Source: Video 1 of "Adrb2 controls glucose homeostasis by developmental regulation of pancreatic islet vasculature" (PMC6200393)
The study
The authors delete the β2-adrenergic receptor gene (Adrb2) in the mouse pancreas and test what the receptor does in pancreatic islets, including insulin secretion, islet blood vessels and blood glucose control.

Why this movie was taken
It is the control recording in a calcium-imaging test of isolated islets; a separate movie shows an Adrb2-deleted islet. Filmed here is one islet from a female control mouse (Adrb2 f/f, floxed gene without deletion), cultured overnight on a laminin-coated dish and loaded with the dye Fluo-4 AM (shown in grey, brighter when intracellular calcium rises). Single panel, spinning disk confocal, 40X; z-stacks of ten 1 µm slices every 15 s; maximum projections were used for analysis, and the movie frames are probably these. By the methods, the islet starts in 2.8 mM glucose, glucose is raised to 20 mM after 5 min, and KCl is added to 30 mM after 10 more min, for 25 min in total. No clock or stimulus label is visible in the two frames supplied. Scale bar probably 50 µm, as in the related figure; not stated for the movie.

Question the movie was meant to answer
Does Fluo-4 signal in the cells of a control islet change during the recording, when, and in which cells?

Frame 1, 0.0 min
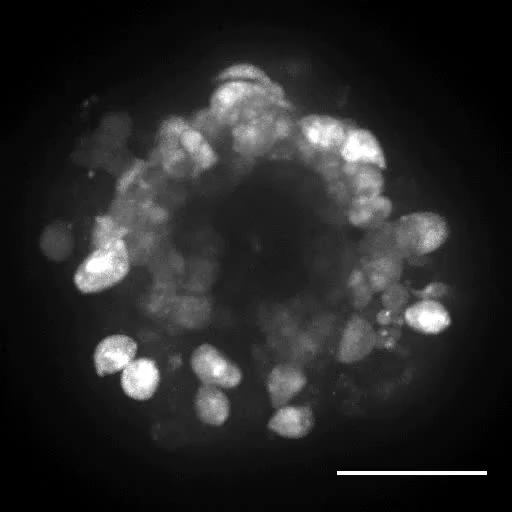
This is an isolated mouse pancreatic islet, a cluster of endocrine cells that senses glucose and secretes hormones. In mouse islets, insulin-secreting β-cells make up most of the mass, with glucagon-secreting α-cells and somatostatin-secreting δ-cells mainly near the rim. β-cells metabolise glucose and raise their ATP/ADP ratio, which closes K-ATP channels, depolarises the membrane and opens voltage-gated calcium channels; the calcium that enters triggers insulin granule release. Gap junctions help β-cells respond together. The experiment will test this chain with 20 mM glucose, then bypass metabolism with KCl, which depolarises cells directly. This islet keeps its Adrb2 gene, so it sets the reference.

By protocol the islet now sits in 2.8 mM glucose, where β-cells should be polarised and calcium low. Fluo-4 nevertheless differs widely between cells: scattered rounded cells at the periphery are bright, many packed neighbours are dim, and the centre is nearly dark. The dark core probably reflects poor dye penetration and shallow optical sampling rather than an absence of cells. The bright cells may hold more dye, be stressed by isolation, or be α-cells, which are often active at low glucose; without identity markers, one frame cannot decide. Changes within each cell will be the useful measure.

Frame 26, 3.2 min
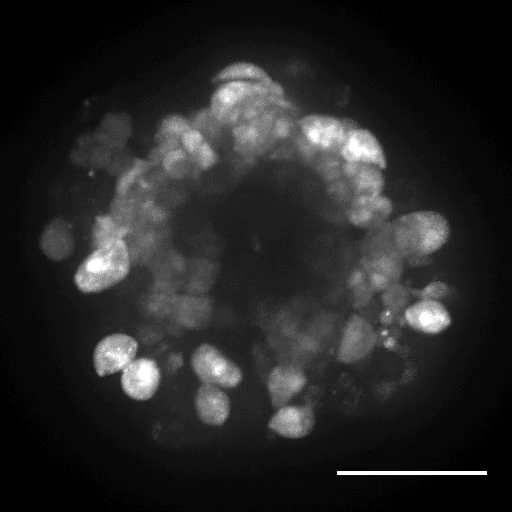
The islet stays at rest: no cell shows a clear, lasting calcium rise, and no wave or shared pulse crosses the β-cell mass. By protocol it is still in 2.8 mM glucose, where too little ATP is made to close most K-ATP channels. The open channels hold β-cells polarised and their voltage-gated calcium channels shut, and coupling to quiet neighbours helps restrain any more excitable cell.

The same peripheral cells remain bright and the packed cells dim, with at most a slight fading in some bright cells that bleaching or dye loss could explain. This steadiness makes uneven dye loading or sustained high calcium in stressed cells somewhat likelier than strongly oscillating α-cells, although sampling every 15 s could miss brief spikes. The cells also hold their positions and outlines, so this stretch gives a usable baseline for each cell before the glucose step.

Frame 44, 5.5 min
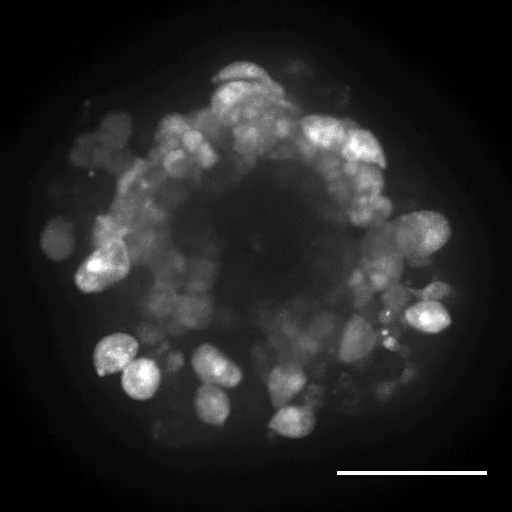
The β-cell mass is still quiet: no cell or coupled group shows a clear calcium rise through 5.5 min. By protocol, glucose rose to 20 mM at about 5 min, so the cells may have had the stimulus for only half a minute, and silence now does not mean failure to respond. Glucose must diffuse into the islet, enter through transporters (mainly GLUT2 in mouse β-cells), be phosphorylated by glucokinase and fuel mitochondria before enough K-ATP channels close. In other mouse islet recordings this delay is typically one to a few minutes, and calcium may first dip as new ATP drives SERCA pumps to load the ER.

The cells keep their size and position, so the glucose solution has probably not yet disturbed the islet. The brightest rim cells have faded smoothly by roughly 10% since the start, which fits bleaching or dye loss, whereas the dim cells outside the left margin have gained about as much, perhaps through slow calcium gain or dye conversion. Both drifts are far too slow and steady for a signalling event, again favouring fixed differences in dye or resting calcium.

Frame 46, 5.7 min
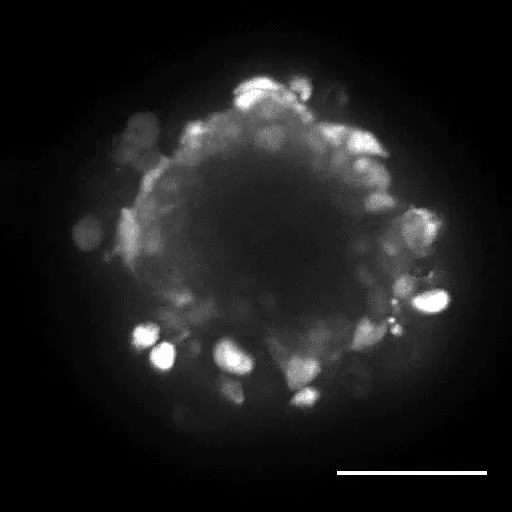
The islet abruptly contracts, by about 8% in width and height within one 15 s step, probably because the glucose solution has just reached it. Its margins draw inward and single cells become smaller, which a focus change alone would not do. My guess is that concentrated glucose, before mixing, drew water out of the cells; fully mixed 20 mM glucose adds too little osmotic load for this.

Only a few rim cells brighten: the paired rounded cells, their elongated neighbour and the lens-shaped cell on the right margin. Shrinking concentrates Fluo-4, so this need not mean calcium entry. Much of the packed, probably β-cell-rich tissue instead fades from view, the large bright cell on the left margin disappears, and the dark core looks wider; overall signal falls by about a fifth. So many cells losing signal together is better explained by the islet moving through the imaged slices, perhaps while the stack was being taken, than by calcium falling. K-ATP-driven activation is therefore not established, and effective glucose exposure may have begun only now.

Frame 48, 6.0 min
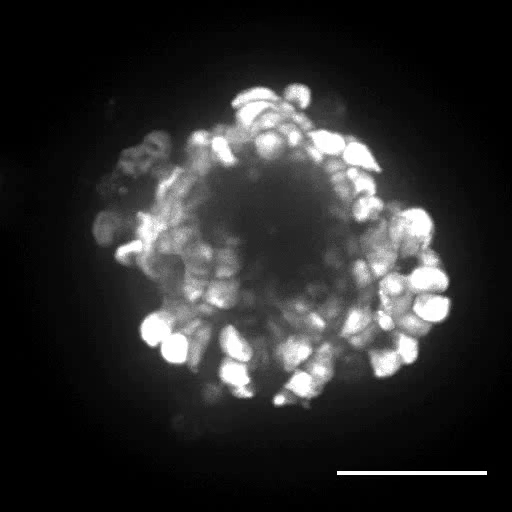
The islet contracts further and most visible rim cells brighten within about one 15 s sampling step, including packed, probably β-cell-rich tissue. It is now about 17% narrower than at 5.5 min, so if depth shrank equally its cells hold little more than half their earlier volume and Fluo-4 should be about 1.7 times as concentrated. Packed cells that stay below saturation are about 1.8 times as bright as at 5.5 min, so water loss alone could explain most of the rise.

The timing also fits the start of a glucose response, with K-ATP channels closing, β-cells depolarising and gap junctions recruiting neighbours, but nothing here separates such calcium entry from dye concentration. The dim cells outside the upper-left margin roughly double while visibly shrinking, and the round cell outside the left margin gains less, so brightening does not follow shrinkage equally in every cell. The lower-left pair is saturated and cannot be judged. Packed cells return to view and others appear at the lower right, so a change in the imaged slices accounts for part of the sudden appearance. The core stays dark. Brightness that outlasts recovery of cell size would favour calcium.

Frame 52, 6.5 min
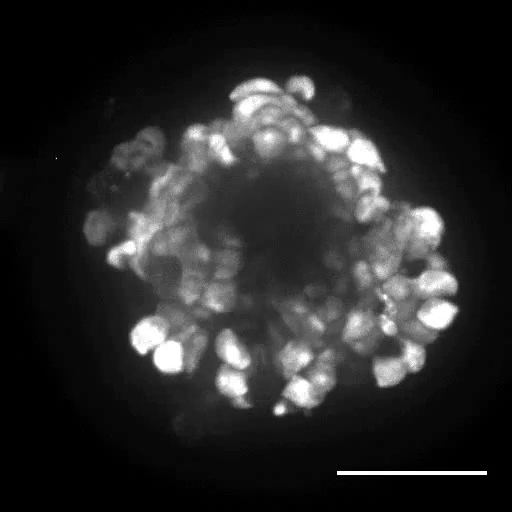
The islet is now swelling back as its cells dim, the pattern expected if shrinkage had concentrated the Fluo-4. Over two 15 s steps the rim moves outward on all sides by roughly 5% of the islet's width, and several lower-right cells enlarge and fade. Probably, mixing of the added glucose solution eased the osmotic load, and cells took water back, perhaps helped by glucose uptake and volume-regulating ion transport.

Calcium may still contribute. Equal swelling in depth would dilute dye by only about 15%, and some packed cells seem to dim more than that, so pumps could also be clearing a brief calcium rise, although a focus shift could add to the loss. The dimming is uneven: the lower-left pair and some outer right cells stay very bright, where saturation may hide a fall. A glucose-driven β-cell response needs a later rise at stable cell size.

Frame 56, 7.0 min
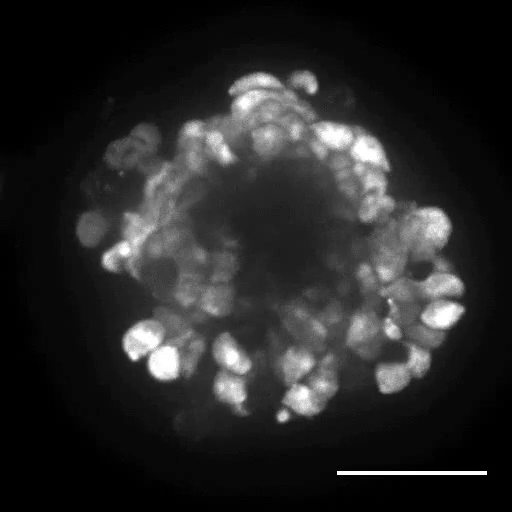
The islet keeps swelling and dimming, so its cells are probably still regaining water after the osmotic shock, and no glucose-driven calcium rise has appeared. The rim moves outward on all sides by a further 3-4% of the islet's width over two 15 s steps, without reversing. The lower right cells separate slightly while keeping their arrangement, which fits expansion better than drift.

Equal swelling in depth would dilute Fluo-4 by roughly 10%. Many packed cells and the large rounded cell on the right margin seem to fade more than that, so some calcium may also be leaving the cytosol. Glucose-fuelled SERCA pumping into the ER is one possible route, but a change of focus could look similar. The upper cell of the lower-left pair now falls below saturation and shows internal structure, confirming that saturation had hidden part of its fall; its partner remains near saturation. The round cell outside the left margin barely dims, so the fading is not uniform bleaching.

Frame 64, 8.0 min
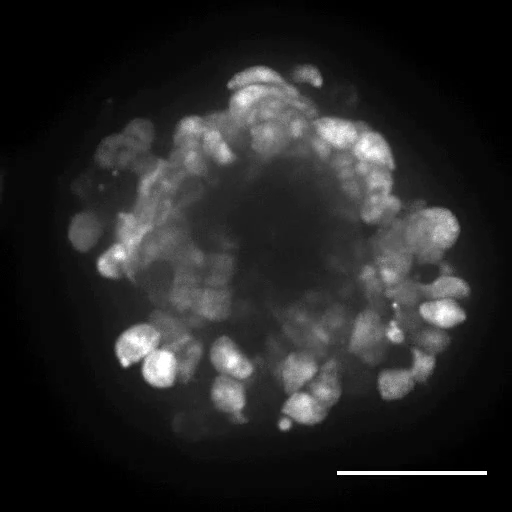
The islet cells are still swelling and dimming, but more slowly, as expected when the osmotic load is mixing away. No glucose-driven calcium rise has begun. The islet widens by another 3-4%, now over a full minute rather than half of one, and its cells keep their arrangement; it remains about 5% narrower than at 5.5 min, so recovery is incomplete. The lower cell of the lower-left pair finally drops below saturation, so its fall was hidden earlier too.

Equal swelling in depth would dilute Fluo-4 by about 10%. Several packed cells and the lens-shaped cell on the right margin seem to lose more, which fits some calcium clearance, perhaps by SERCA fuelled by new ATP, although bleaching or a focus shift could add to it. In other work, glucose metabolism itself swells β-cells and opens LRRC8 volume-regulated anion channels that aid depolarisation (PMC5958052); I cannot separate that from osmotic recovery here.

If glucose arrived near 5.7 min, about 2.3 min of silence still lies within the usual response delay.

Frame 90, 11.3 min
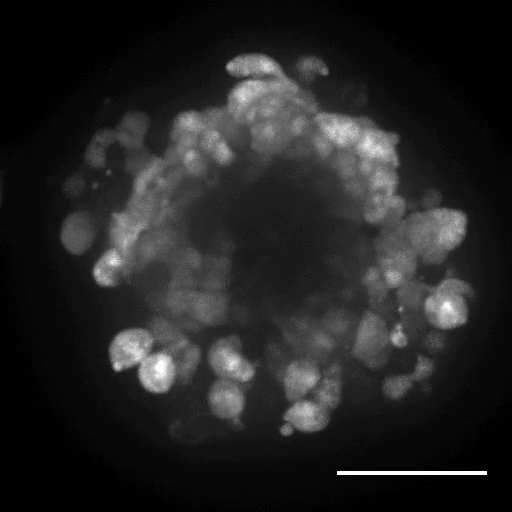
The islet has regained its pre-glucose size without any glucose-driven calcium rise, and by 11.3 min that silence is telling. If glucose arrived near 5.7 min, the cells have had over 5 min, longer than the usual delay. Most followed cells, packed tissue included, are now about as bright as at 5.5 min or slightly dimmer, so the 6.0 min brightening left no sustained elevation behind. No shared pulse or wave appears either; in other mouse islets, glucose drives calcium oscillations with a period of 1-2 min at 11 mM and faster at 25 mM (PMC11952499), and sampling every 15 s should catch the slower ones. Either few visible cells are activating K-ATP-linked calcium entry, or their response came within the brief 6.0 min brightening, tangled with shrinkage. The shrinkage itself may have blunted it, since hyperosmotic solution reduces glucose-stimulated insulin release from mouse islets (PMC12220942).

The islet expands by about 4% and then nearly stops, so volume recovery is close to complete. The lens-shaped cell on the right margin rounds up, mostly by 9.1 min, and several lower cells become rounder, consistent with water uptake or looser contacts. Two lower-right cells instead shrink and dim, probably because they are leaving the imaged slices.

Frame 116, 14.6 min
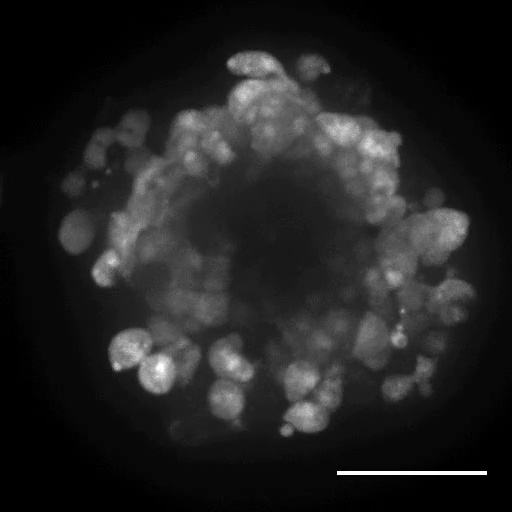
One bright cell on the lower right margin probably ruptures: it holds its Fluo-4 through 13.5 min, loses most of it by 14.1 min, and leaves a dim, uneven remnant by 14.6 min. Calcium clearance should dim a cell but keep its outline. Here the round outline breaks up, which fits a failed plasma membrane leaking dye; detachment or a move out of the imaged slices could look similar, though nearby cells stay in focus. It is probably the cell that rounded up by 9.1 min, so that rounding may have been early injury, and its high signal fits a stressed cell. The crescent-shaped neighbour stands out more, perhaps only because it is unmasked.

The rest of the islet is nearly stable, expanding by about 1% with slight fading. Nearly 9 min after the probable glucose arrival, no shared calcium rise has followed. By protocol, KCl is due about now and will test whether these cells can still admit calcium.

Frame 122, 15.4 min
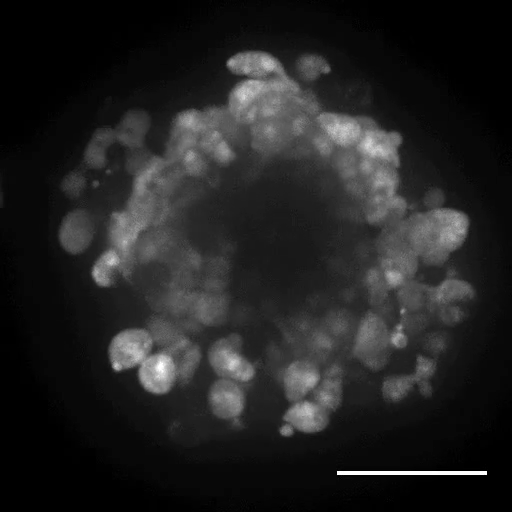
The islet stays quiet across the scheduled KCl time: no cell or group brightens through 15.4 min, and cell sizes and positions hold steady, so volume recovery has essentially levelled off. High external potassium should act much faster than glucose, because it shifts the potassium equilibrium potential and depolarises β-cells directly, opening voltage-gated calcium channels within seconds and needing no metabolism. The silence therefore probably means that KCl has not yet reached the islet, rather than that the cells cannot admit calcium. The first solution change seemed to arrive about 0.7 min after its scheduled time, and a similar lag would put KCl near 15.7 min.

The remnant beside the crescent-shaped cell breaks up and dims slightly further without recovering, while the crescent keeps its outline. That modestly supports rupture with dye loss over a transient fall in calcium. The steady signal elsewhere gives a fresh baseline, useful because adding concentrated KCl could shrink cells again and mimic calcium entry.

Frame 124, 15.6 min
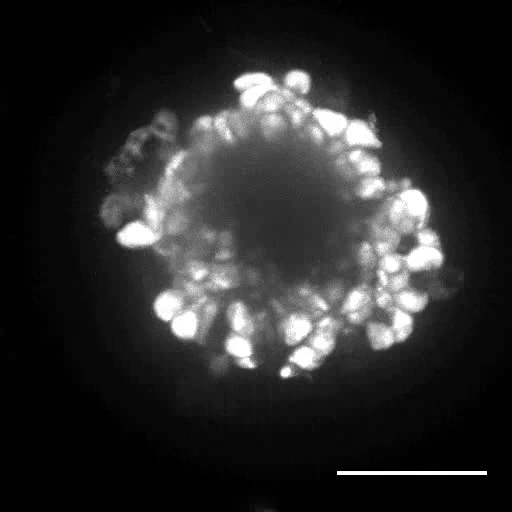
The islet shrinks violently and brightens almost everywhere within about 15 s, so concentrated KCl has probably just arrived, close to the predicted 15.7 min. High potassium should depolarise β-cells directly and drive calcium in through voltage-gated channels, which fits the near-synchronous rise around the rim, including packed, probably β-cell-rich tissue.

Water loss is the main confounder. The islet contracts by 18-20% in width and height, and the lower-left pair by over a quarter in diameter despite saturation. Equal loss of depth would concentrate Fluo-4 about 1.8-fold across the islet, whereas packed cells below saturation brighten only about 1.6-fold, so calcium entry is expected here but not needed to explain the rise. Fully mixed 30 mM KCl should shrink cells far less, so undiluted stock probably reached them first. The dim cells outside the upper-left margin shrivel and turn ragged yet brighten by only about a quarter, so shrinkage does not brighten every cell equally. The dye-depleted remnant on the lower right margin stays dim, as a ruptured cell should. The left-margin cell instead looks much larger, so swelling or movement within the imaged slices is also at work.

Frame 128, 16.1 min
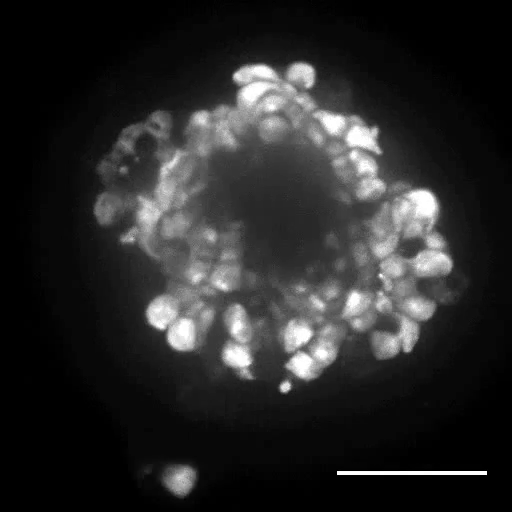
The islet is taking water back and dimming, as it did after the first solution change, so part of the 15.6 min brightening was dye concentrated by shrinkage. The rim moves outward by about 3-4% in width and height over two 15 s steps, probably as the concentrated KCl mixes, and equal swelling in depth would dilute Fluo-4 by roughly 10%. Many rim cells stay bright, and the large cell on the right margin remains near saturation, which leaves room for sustained calcium entry. If high potassium holds β-cells depolarised, calcium should settle above baseline as channels partly inactivate and pumps work.

The bright cell on the left margin disappears within one step, leaving only a small ragged scrap by 16.1 min. It may have burst under the osmotic swing, as its enlargement at 15.6 min could suggest, or moved out of the imaged slices: the same cell vanished at 5.7 min and was partly back at 6.0 min. It is unlikely to be the free cell now below the islet, which was already entering at 15.6 min and drifts in steadily from outside.

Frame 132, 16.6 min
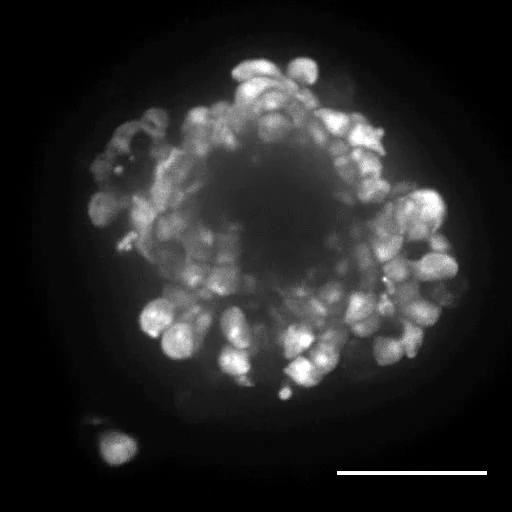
The islet is still regaining water as the added KCl probably mixes, so fading Fluo-4 remains partly a volume signal. The rim widens by another 3-4%, much as in the previous half minute, and equal swelling in depth would dilute the dye by roughly 10%. The lower-left pair swells more, by about 8% in diameter, and loses its saturation; dilution of about 20% could explain that without calcium leaving. The drifting free cell also enlarges slightly and dims, suggesting that each cell recovers volume by itself, although tumbling could contribute. High external potassium may add to the swelling as K⁺ and Cl⁻ enter together.

The large right-margin cell also falls from saturation, weakening it as evidence of sustained calcium entry. Several lower-centre and upper-right cells stay bright, so held depolarisation remains possible, most convincingly if they outlast recovery. Some of these look angular and poorly re-expanded, so injury could also sustain brightness. The scrap on the left margin has lengthened and brightened slightly since 16.1 min, which fits a cell re-entering the imaged slices or resealing better than one simply losing its dye.

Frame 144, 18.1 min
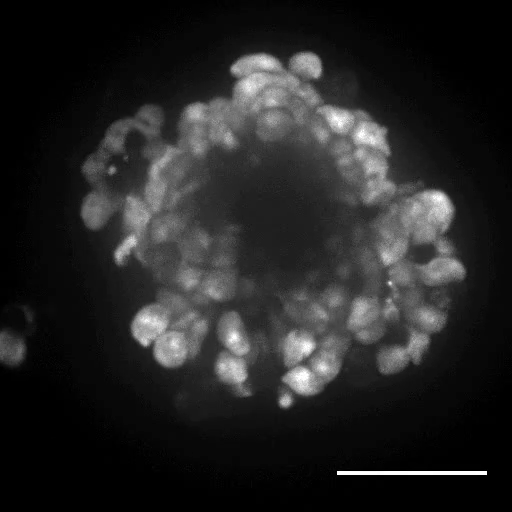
The islet cells are still regaining water, but more slowly: the rim widens by another 4% or so over 1.5 min, against 3-4% in the previous half minute, so the osmotic load has probably mostly mixed away. Just over half of the KCl-time shrinkage in width is now reversed. Equal swelling in depth would dilute Fluo-4 by roughly 12%, which fits much of the gradual fading, and no second calcium rise or shared pulse appears.

Several lower-centre and upper-right cells remain comparatively bright as their angular outlines soften. That leaves room for a calcium plateau under held depolarisation, though heavy dye loading would look similar. The dim cells outside the upper-left margin regain smooth, rounded outlines, so most probably kept intact membranes. The scrap on the left margin grows from a fragment into a smooth rod over this stretch, so it is probably part of a surviving cell coming back into the imaged slices, or a resealed piece taking up water, rather than debris. The free cell has drifted to the edge of the field with its faint companion, so its dimming is no guide to the islet's calcium.

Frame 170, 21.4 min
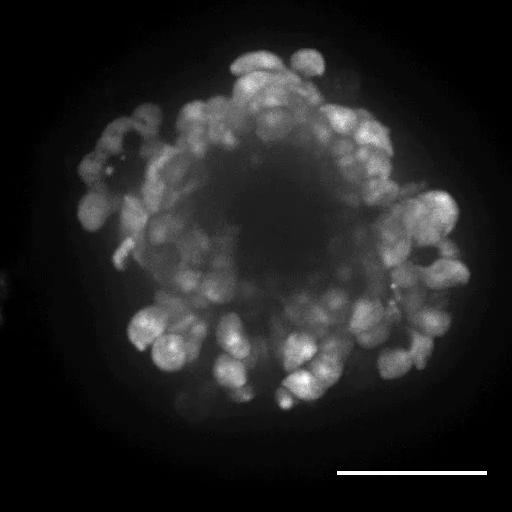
The islet settles towards a steady volume, with no new calcium rise nearly 6 min after KCl probably arrived. The rim widens by only about 2% over 3.3 min, and equal swelling in depth would dilute Fluo-4 by roughly 6%. Packed cells and the lower-left pair fade gently without a pulse or wave, so dilution plus some bleaching could explain much of the decline.

Under held depolarisation, calcium often falls to a plateau as channels inactivate and pumps remove it. Set against each cell's own level at 15.4 min, most of the islet shows no such plateau: the lower-left pair is dimmer and the packed tissue about level, although the islet is still about 7% narrower, which alone should raise dye concentration by roughly a quarter. The lower-centre cells are the exception, about 25% above their earlier brightness with smoother outlines, but shrinkage could supply much of that, and a shift of the imaged slices could add to it. Sustained entry there stays possible and unproven.

The rod on the left margin lengthens a little more and keeps much of its signal, so it still holds dye behind a membrane or has moved further into view.

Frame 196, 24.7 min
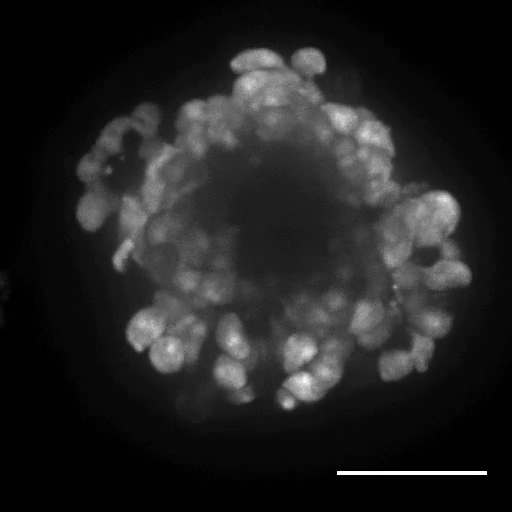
The islet ends the recording nearly at steady volume and without another calcium rise, about 9 min after KCl probably arrived. The rim widens by only about 1% over 3.3 min, and the islet stays about 6% narrower than just before KCl. If the KCl was added on top of the existing salt, its extra osmotic load of roughly 50 mOsm would hold cells at about that size, so the cells have probably reached balance rather than stopped partway. Fluo-4 fades slightly in most cells while the brightness ranking barely changes. Slow bleaching or dye loss, with a little dilution, could explain this as well as a declining calcium plateau under depolarisation.

Taken together, Fluo-4 rose in many rim cells only twice, near 6.0 and 15.6 min, each time as the islet shrank around a scheduled solution change and by about as much as the shrinkage predicts. Calcium entry may have contributed, but the movie alone neither requires nor measures it. The lower-centre cells remain above their pre-KCl brightness, the lower-left pair below. The dark core's response remains unknown, and without identity markers the responders cannot be assigned to β-cells.

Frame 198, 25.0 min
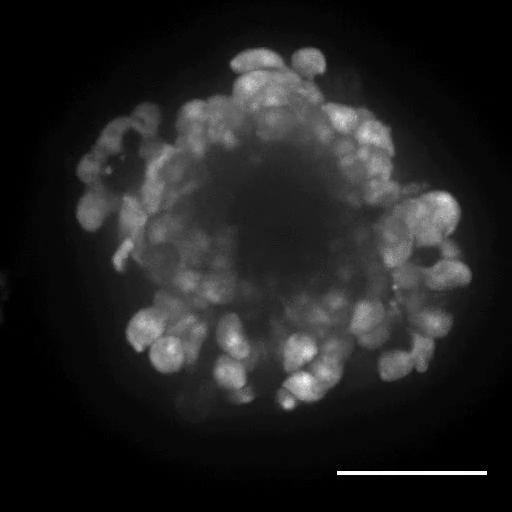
The islet does not visibly change in these last 15 s steps: cells keep their size, position and order of Fluo-4 brightness, with no pulse or wave. That fits cells whose volume has settled and whose calcium is either low or held at a plateau. If potassium is still high, steady depolarisation would be expected to suppress the oscillations that glucose can drive, so the absence of pulses does not separate these two states.

The stillness also shows how little the signal varies between neighbouring frames when the islet is undisturbed. The jumps near 6.0 and 15.6 min were therefore real changes in the preparation, although how much was calcium entry and how much was shrinkage remains unresolved. Most visible rim cells keep their outlines and dye to the end, so most probably still have intact membranes; the cell that lost its dye near 14 min is the clear exception, and the fate of the left-margin cell is uncertain.

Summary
Mouse β-cells couple glucose to secretion: metabolism raises ATP/ADP, K-ATP channels close, the membrane depolarises, and calcium enters to trigger insulin release. High potassium skips metabolism and depolarises cells directly.

This control islet was quiet until about 5.5 min, with fixed Fluo-4 differences between cells. At 5.7-6.0 min, soon after glucose was due, it shrank by about 17% in width and most visible rim cells brightened. It then swelled and dimmed, regaining its starting size by about 11 min with most followed cells no brighter than before, and no later pulse or wave followed. At 15.6 min, soon after KCl was due, it shrank by 18-20% and brightened nearly everywhere, then dimmed as just over half of the lost width returned by 18 min. Concentrated stock probably drew water out each time, which concentrates dye; calcium entry may have added to it.

At 25.0 min the islet is still about 6% narrower than before KCl, probably held there by the added salt. One bright margin cell probably ruptured near 14 min; another vanished near 16 min, but a growing remnant leaves its fate open.

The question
Partly answered. Fluo-4 clearly changes: many rim cells brighten near 6.0 min and again at 15.6 min, including packed, probably β-cell-rich tissue. The 5.5 and 6.0 min frames show the first rise, and 15.4 against 15.6 min the second. Dim cells outside the upper-left margin roughly double at 6.0 min but gain only about a quarter at 15.6 min, and the dark core cannot be judged.

The movie does not show how much of either rise is calcium. In packed cells below saturation both rises (about 1.8-fold and 1.6-fold) are close to what the shrinkage alone predicts (about 1.7-fold and 1.8-fold), and movement through the imaged slices adds uncertainty. At matched size, 11 and 15 min against 5.5 min, there is no sustained elevation after glucose. The stimulus times come from the protocol, and without identity markers the responders cannot be assigned to β-cells.

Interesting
1. Islet cells shrink within 15-30 s of each probable addition and recover over minutes, probably by osmotic water loss, mixing and volume regulation (fairly sure of the shrinkage, less of its cause). The Adrb2-deleted islet in Video 2 does not shrink at its first step and by only about 3% after its second; at the first step its field shifts sideways and followed cells brighten together by about 40%, as an optical change would. The two islets therefore met different physical conditions, and comparing their brightness does not isolate Adrb2. Use premixed solutions, matched mannitol and a calcium-insensitive volume dye.

2. Lower-centre cells outshine the lower-left pair at 25.0 min, whereas the pair led at 14.6 min. They stay about 20-30% above their pre-KCl level while the pair falls 10-20% below it. They may hold a calcium plateau under depolarisation (low confidence; residual shrinkage and focus could contribute). Track single cells in three dimensions with a ratiometric indicator, block L-type channels during KCl, then stain for insulin, glucagon and somatostatin.

3. The bright left-margin cell vanishes at both additions and returns small each time, and its last remnant lengthens from 16 to 25 min. It may be moving through the imaged slices, or be injured and resealing (low confidence). Take deeper stacks with a membrane-impermeant dead-cell dye and compare gentle perfusion.

